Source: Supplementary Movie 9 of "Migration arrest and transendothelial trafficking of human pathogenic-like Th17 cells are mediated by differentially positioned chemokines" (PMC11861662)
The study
The authors sort subgroups of CD4+ T cells from the blood of healthy human donors by their surface chemokine receptors, perfuse them over cultured human endothelial cells in a flow chamber, and test which receptors matter for how the T cells interact with the endothelium.

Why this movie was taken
It is the treated half of a pair with an untreated control (Movie 8). CCR6-high CCR2+ CD4+ T cells were pre-incubated with pertussis toxin (1 µg/mL, 3 h), which inhibits Gi/o proteins, the main mediators of chemokine receptor signals. They were perfused over a monolayer of human umbilical vein endothelial cells (HUVECs) activated with TNF-α. Single panel, grey-scale DIC, 20× objective, no fluorescent marker. By the methods, shear stress is 0.75 dyne/cm² for 4 min, then 3 dyne/cm² for 16 min, at 37 °C. The printed clock (h:min:s) runs from 0 to about 19 min 17 s; the file has 99 frames, so about 12 s apart if evenly spaced. Scale bar 50 µm.

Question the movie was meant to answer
How do these T cells behave on the endothelial layer under flow when Gi/o signalling is inhibited?

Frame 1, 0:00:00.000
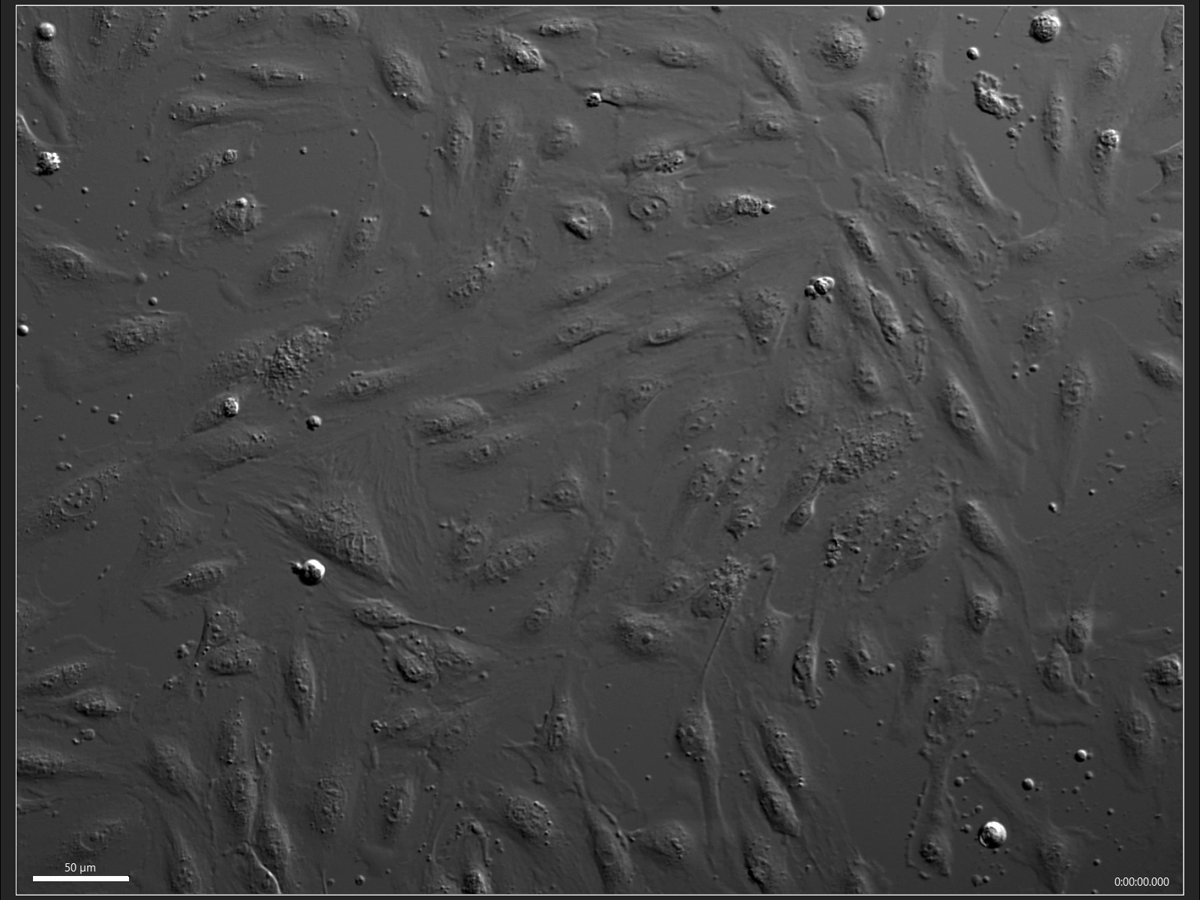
The system is a model of an inflamed vessel wall: TNF-α-activated endothelial cells beneath a flow of human CCR6-high CCR2+ CD4+ T cells. In other work, TNF-α makes endothelium display E-selectin, VCAM-1 and ICAM-1 and present chemokines on its surface. Selectins, and partly VCAM-1, catch and slow passing T cells. Chemokine receptors then signal through Gi to switch the integrins LFA-1 and VLA-4 to high affinity, so the cell arrests, flattens, polarises, crawls and may migrate through the layer. Pertussis toxin ADP-ribosylates Gαi and uncouples it from the receptors. The experiment therefore asks which steps survive: capture and rolling need not depend on Gi, whereas firm arrest, spreading and transmigration often do.

The wall appears to be in place before much T-cell recruitment. The endothelial cells are thinly spread, with oval nuclei and granular perinuclear cytoplasm, and they point in various directions, as expected without long flow conditioning. Borders are hard to trace, so I cannot tell whether every smooth area is covered by cells. The few bright, round bodies vary widely in size; some could be early T cells, but many are probably dead cells or debris. No clearly spread or polarised T cell is evident, and one frame cannot show rolling.

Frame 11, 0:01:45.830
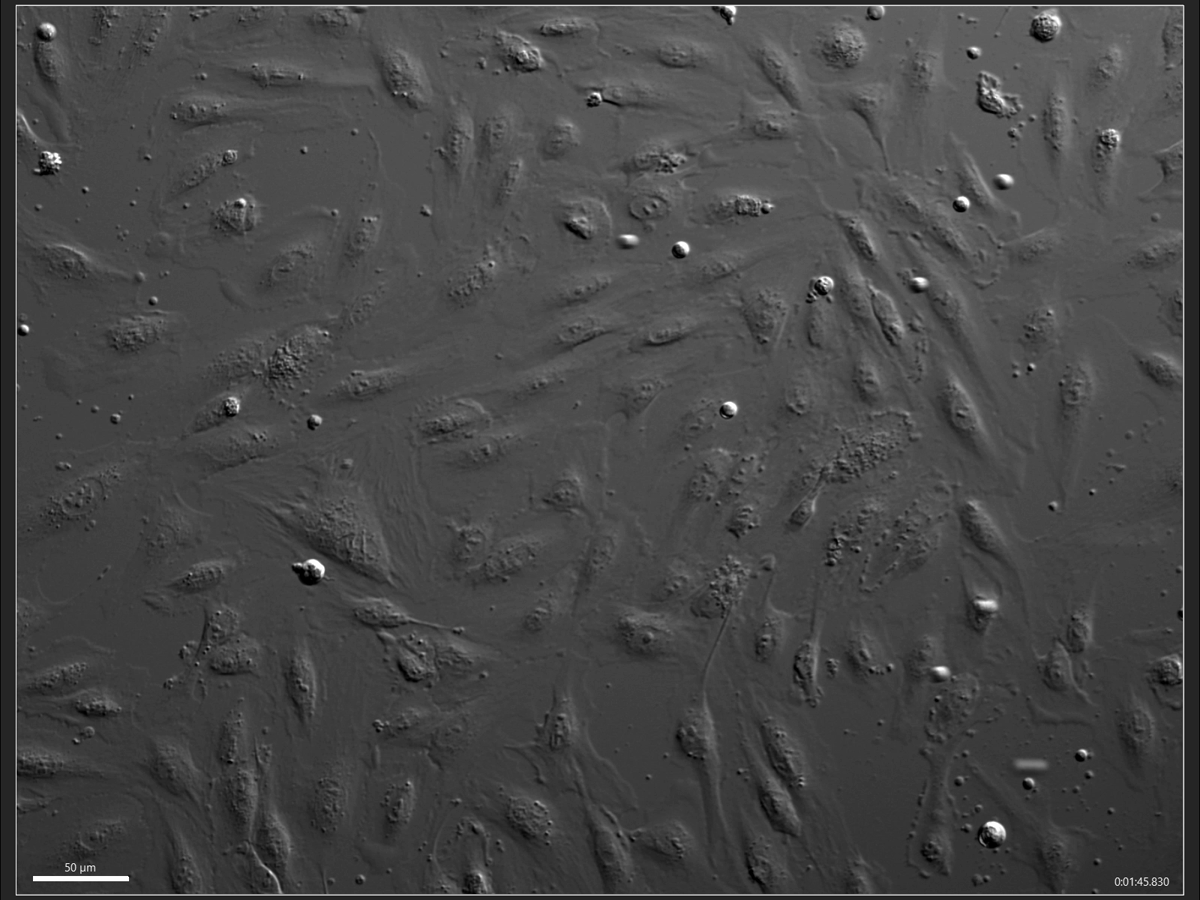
T cells are reaching the inflamed endothelium, and the wall slows some of them, but none has visibly spread. They have passed along the wall since about 0:21. The arrivals now are compact, about 8–10 µm across. Some are sharp, others slightly smeared, and a few are streaked because they moved during the exposure, so cells near the wall are travelling at very different speeds. Flow itself is uneven: passing cells are only slightly blurred at 1:25 but drawn into long streaks at 1:35. A group seen near 1:25 is no longer in place by 1:46, so contact is mostly brief.

Two cells are more informative. One, appearing by 1:14, shifts only about 1 µm over the next 10 s, then about 18 µm in 21 s along the axis of the streaks, while staying round. It is still there at 1:35, when others streak past, so bonds must hold it. This stop-and-go movement fits rolling on short-lived bonds, probably E-selectin with some VCAM-1–VLA-4, and suggests that capture survives Gi inhibition. The other settles at the upper edge of the layer by 1:35 with a short projection and has not moved 10 s later. Arrest may still develop. Most bright bodies present at the start have not moved, supporting their identity as debris or dead cells.

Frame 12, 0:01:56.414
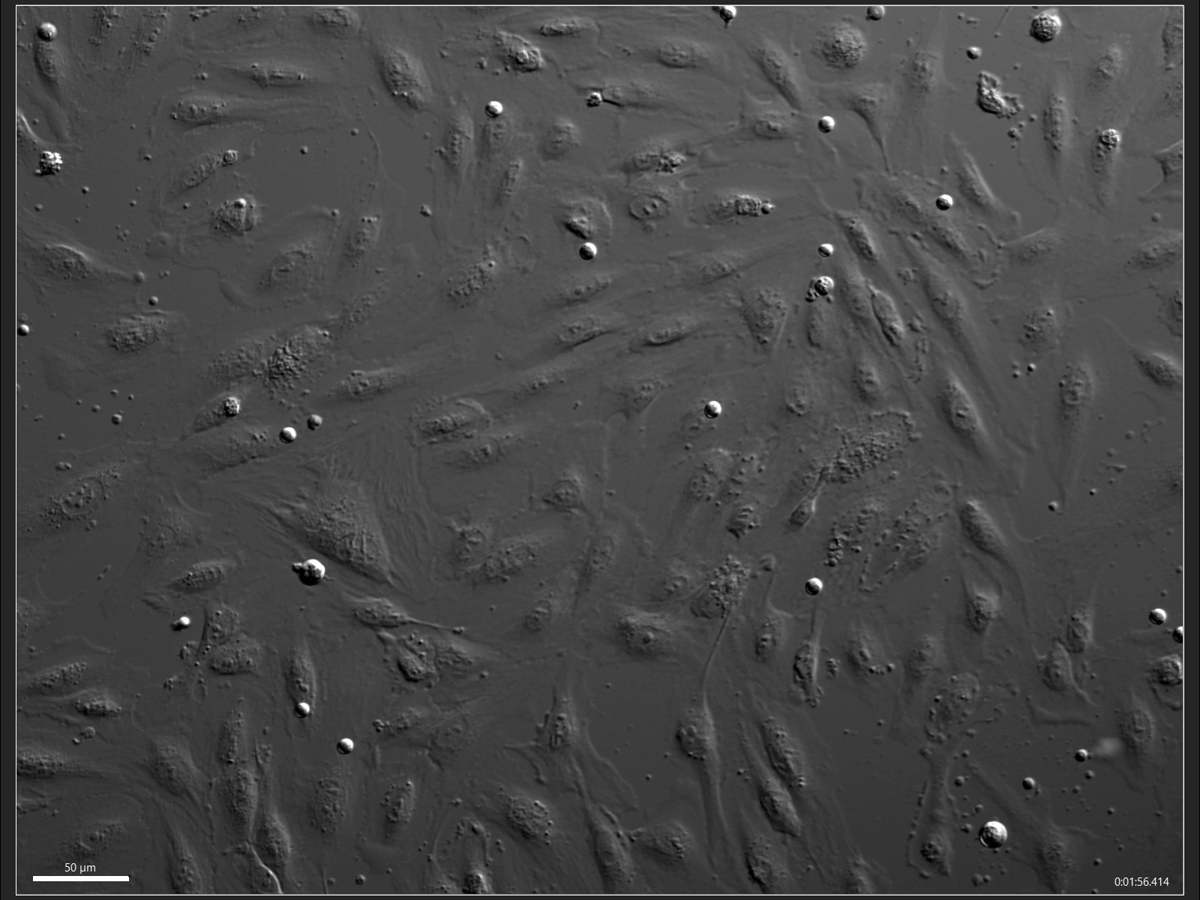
Many more T cells now look slow on the inflamed endothelium, but a drop in flow probably explains much of this rather than new bonds. About a dozen compact, round cells appear sharp, whereas smeared cells outnumbered sharp ones 11 s earlier; the only blurred cell is not drawn out along the flow axis, as it would be in steady flow.

Two cells can be followed with fair confidence, one in the centre of the layer and one near its upper right. Each moves 8–9 µm, about one cell diameter, in the same direction, or roughly 0.8 µm/s on average. A cell carried freely beside the wall at 0.75 dyne/cm² should travel at a few hundred µm/s, so bonds may be braking them, but only if flow was kept up; the central cell's hold at 1:35, among fast streaks, is the better evidence. A third probably covers about 48 µm, suggesting weaker or fewer bonds.

The upper-edge cell stays where it was, so one T cell is already holding rather than rolling. Selectin and VCAM-1 tethers probably form and break without Gi-driven integrin activation. No other arrival has visibly flattened or polarised, though it is too early to call this a block.

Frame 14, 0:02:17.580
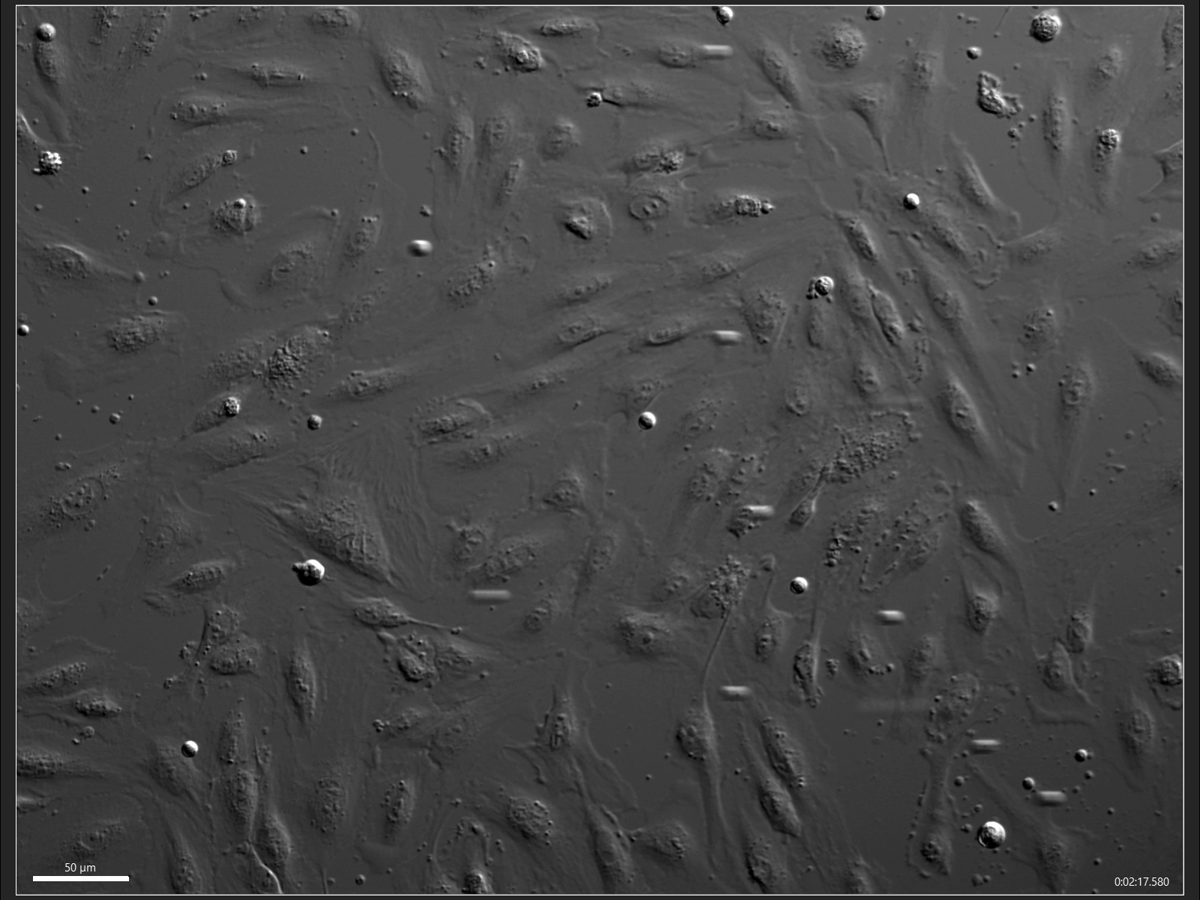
Most T cells that looked slow at 1:56 have been swept on, while a few still roll, so flow had dipped and has now recovered. At 2:07 almost every cell was sharp and the central one drifted about 3 µm against the usual direction; now only about four of these arrivals remain compact and sharp or nearly so, and roughly eight others are streaked along the flow axis. The rollers that persist through the recovery are better evidence of adhesion.

Two of them make the stop-and-go clear. One in the lower centre of the layer holds still for about 10 s, then moves about 8 µm downstream in the next 10 s; one at the upper right creeps 2–3 µm, then about 15 µm. Near the lower left, what is probably one cell covers about 80 µm in 21 s (roughly 4 µm/s). All stay round, as expected if selectin or VCAM-1 bonds brake them without Gi-driven integrin arrest. The cell at the upper edge, present since 1:35, remains in place, so a few rollers cannot show that arrest is blocked.

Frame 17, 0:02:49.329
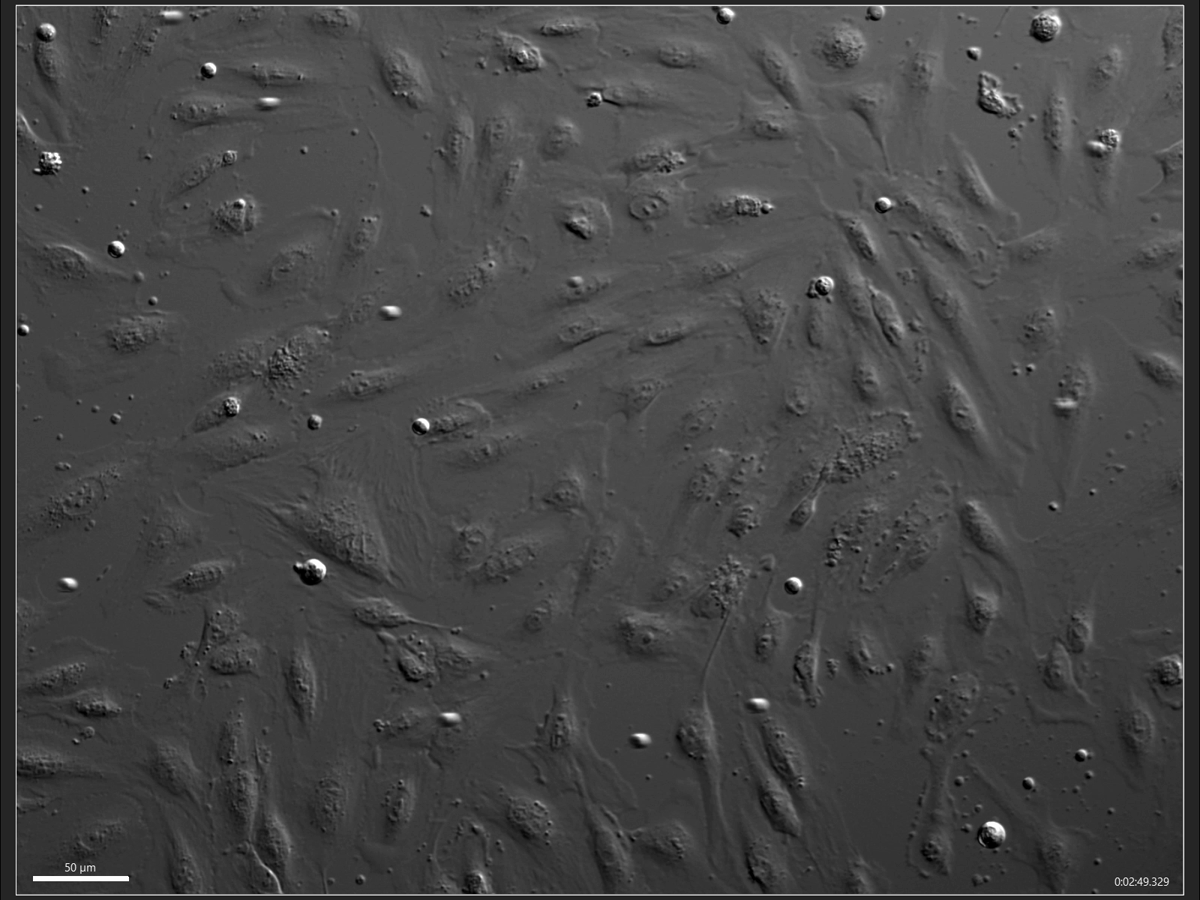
Two round T cells have braked much harder on the inflamed endothelium, edging from rolling toward arrest although Gi signalling should be inhibited. The roller at the upper right moves about 14 µm downstream in 10 s, then stays within 1–2 µm for 21 s. The one right of centre moves only 2–3 µm early on and then also holds. A third, held at left of centre for the last 10 s, may be the former central roller, released and recaught about 100 µm downstream. The roller near the lower left is gone, and about nine other cells are still smeared as they pass.

These longer pauses probably mean that more bonds are sharing the load: E-selectin, VLA-4 on VCAM-1 at resting affinity, or residual Gi signalling. Firm contact may therefore not be fully lost, but earlier pauses ended in movement, and flow is still at the low setting. The upper-right cell shows a short projection on its upstream side from about 2:39, which could be a membrane tether stretched by flow or a first protrusion. No held cell has visibly flattened, and half a minute is too short to call that a block.

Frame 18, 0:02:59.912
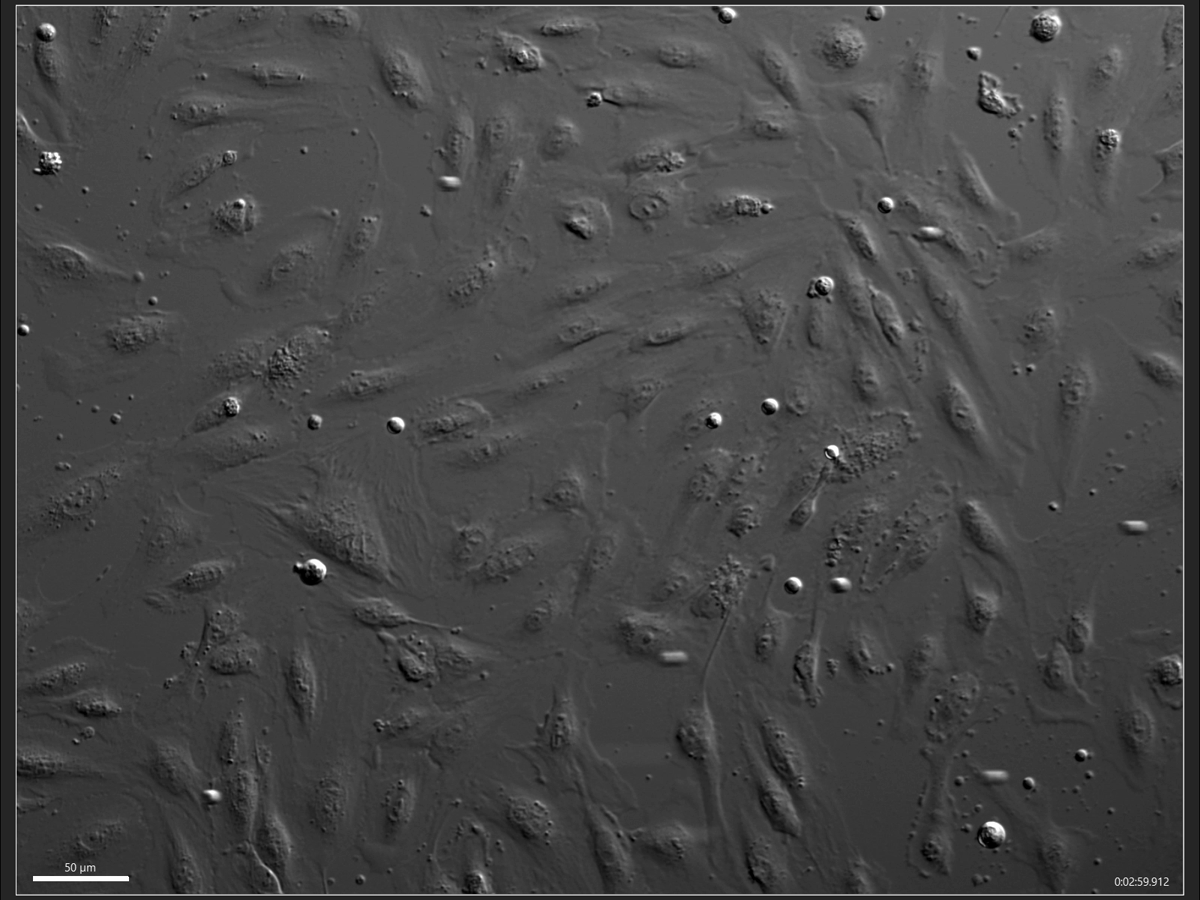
The inflamed endothelium is catching new T cells while losing others, so the held population turns over rather than simply building up. The cell right of centre stays within about 1 µm, extending its pause to roughly 30 s. The upper-right cell also keeps its grip but has edged about 2–3 µm against the flow since 2:39, keeping a short upstream projection; drag cannot push it that way, so it may be starting to crawl. The third, left of centre, slips about 13 µm downstream, so its hold was a pause in rolling rather than arrest. Two compact cells further downstream are gone.

Three sharp, round cells now sit within about 60 µm of each other, right of centre, where none were 10 s earlier; the furthest upstream lies on a granular endothelial cell. Several others are still streaked, so a general drop in flow is unlikely to explain these captures. The endothelium there may display more E-selectin or VCAM-1, though chance is possible, and one frame cannot separate slow rolling from arrest.

Capture and some longer holds thus persist under pertussis toxin. Resting-affinity bonds could explain a cell that only holds, but hardly one that moves upstream; the higher shear will test them.

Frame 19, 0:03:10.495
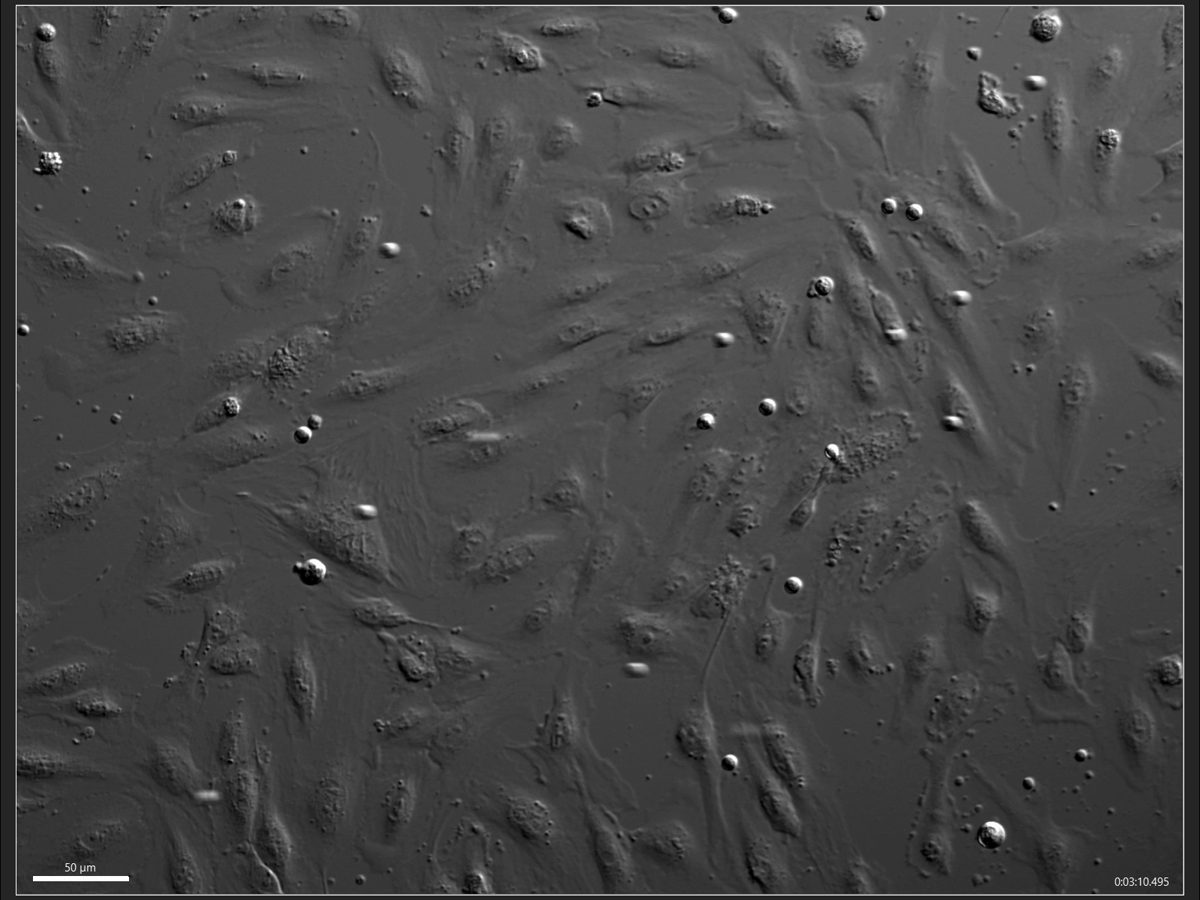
The inflamed endothelium is now holding several T cells while others still roll or pass, so firmer contact exists despite pertussis toxin. The last frame's trio of captures, right of centre, separates into two behaviours: two cells move no more than about 1 µm in 10 s, while the third creeps about 4 µm downstream, consistent with slow rolling. The older cell just below them has not shifted, extending its hold to about 40 s. Left of centre, the intermittent roller has probably slipped about 50 µm, showing how easily weaker attachments fail.

At the upper right, a second round cell now sits upstream of the earlier one. The earlier cell has moved another 1 µm or so against the flow, continuing a creep of nearly 4 µm since 2:39, so early crawling explains it better than contact with the newcomer. In other work, upstream crawling of CD4+ T cells on TNF-α-activated HUVECs depends on LFA-1–ICAM-1 (PMC6527389). About eight other cells are briefly smeared, so traffic near the wall has increased, though slightly weaker flow could contribute.

The holding cells remain mostly round: stable tethering is evident, and one cell probably goes a step further.

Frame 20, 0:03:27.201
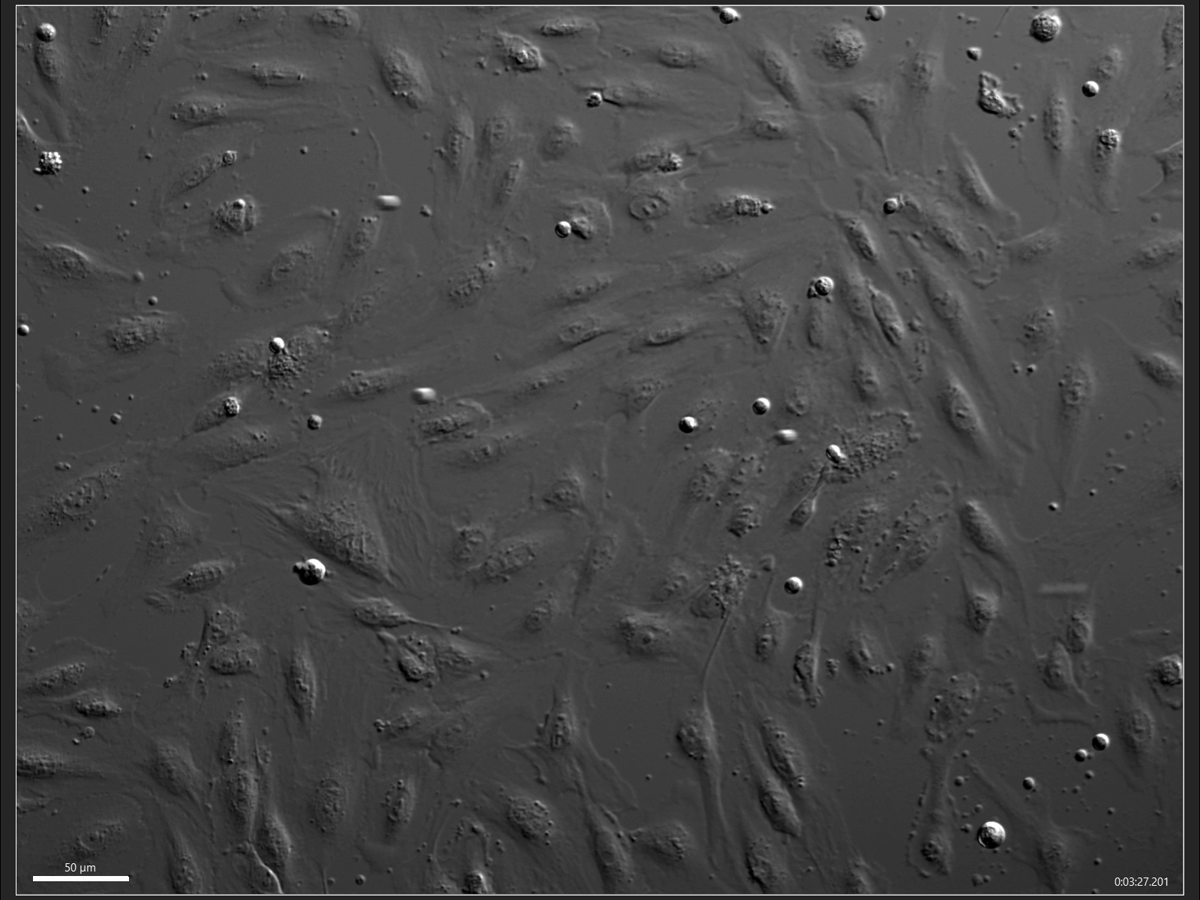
The inflamed endothelium keeps exchanging T cells, and tether strength differs clearly between neighbours on the same patch of wall. In the trio right of centre, the furthest upstream cell stays within about 1 µm over 17 s but is no longer round: it stretches and sends a short extension over the granular endothelial cell. The middle one edges about 3 µm downstream, and the third rolls about 9 µm (0.55 µm/s). The older cell below them still holds, for nearly a minute now.

At the upper right, the newcomer has gone and the earlier cell remains. It has crept about 5 µm against the flow since 2:39 and carries a thin upstream protrusion, so it is polarising and crawling under pertussis toxin. The upper-edge cell, in place since 1:35, also bulges upstream. The left-of-centre roller is no longer in place.

Four sharp, round cells occupy new sites, one against a rounded endothelial cell, while about four others are still smeared. Capture continues, but losses nearly offset it.

The rolling cells probably depend on a few selectin and resting-affinity VLA-4 bonds; the reshaping ones probably engage LFA-1, through incomplete Gi inhibition or Gi-independent signals. The higher shear is still to come.

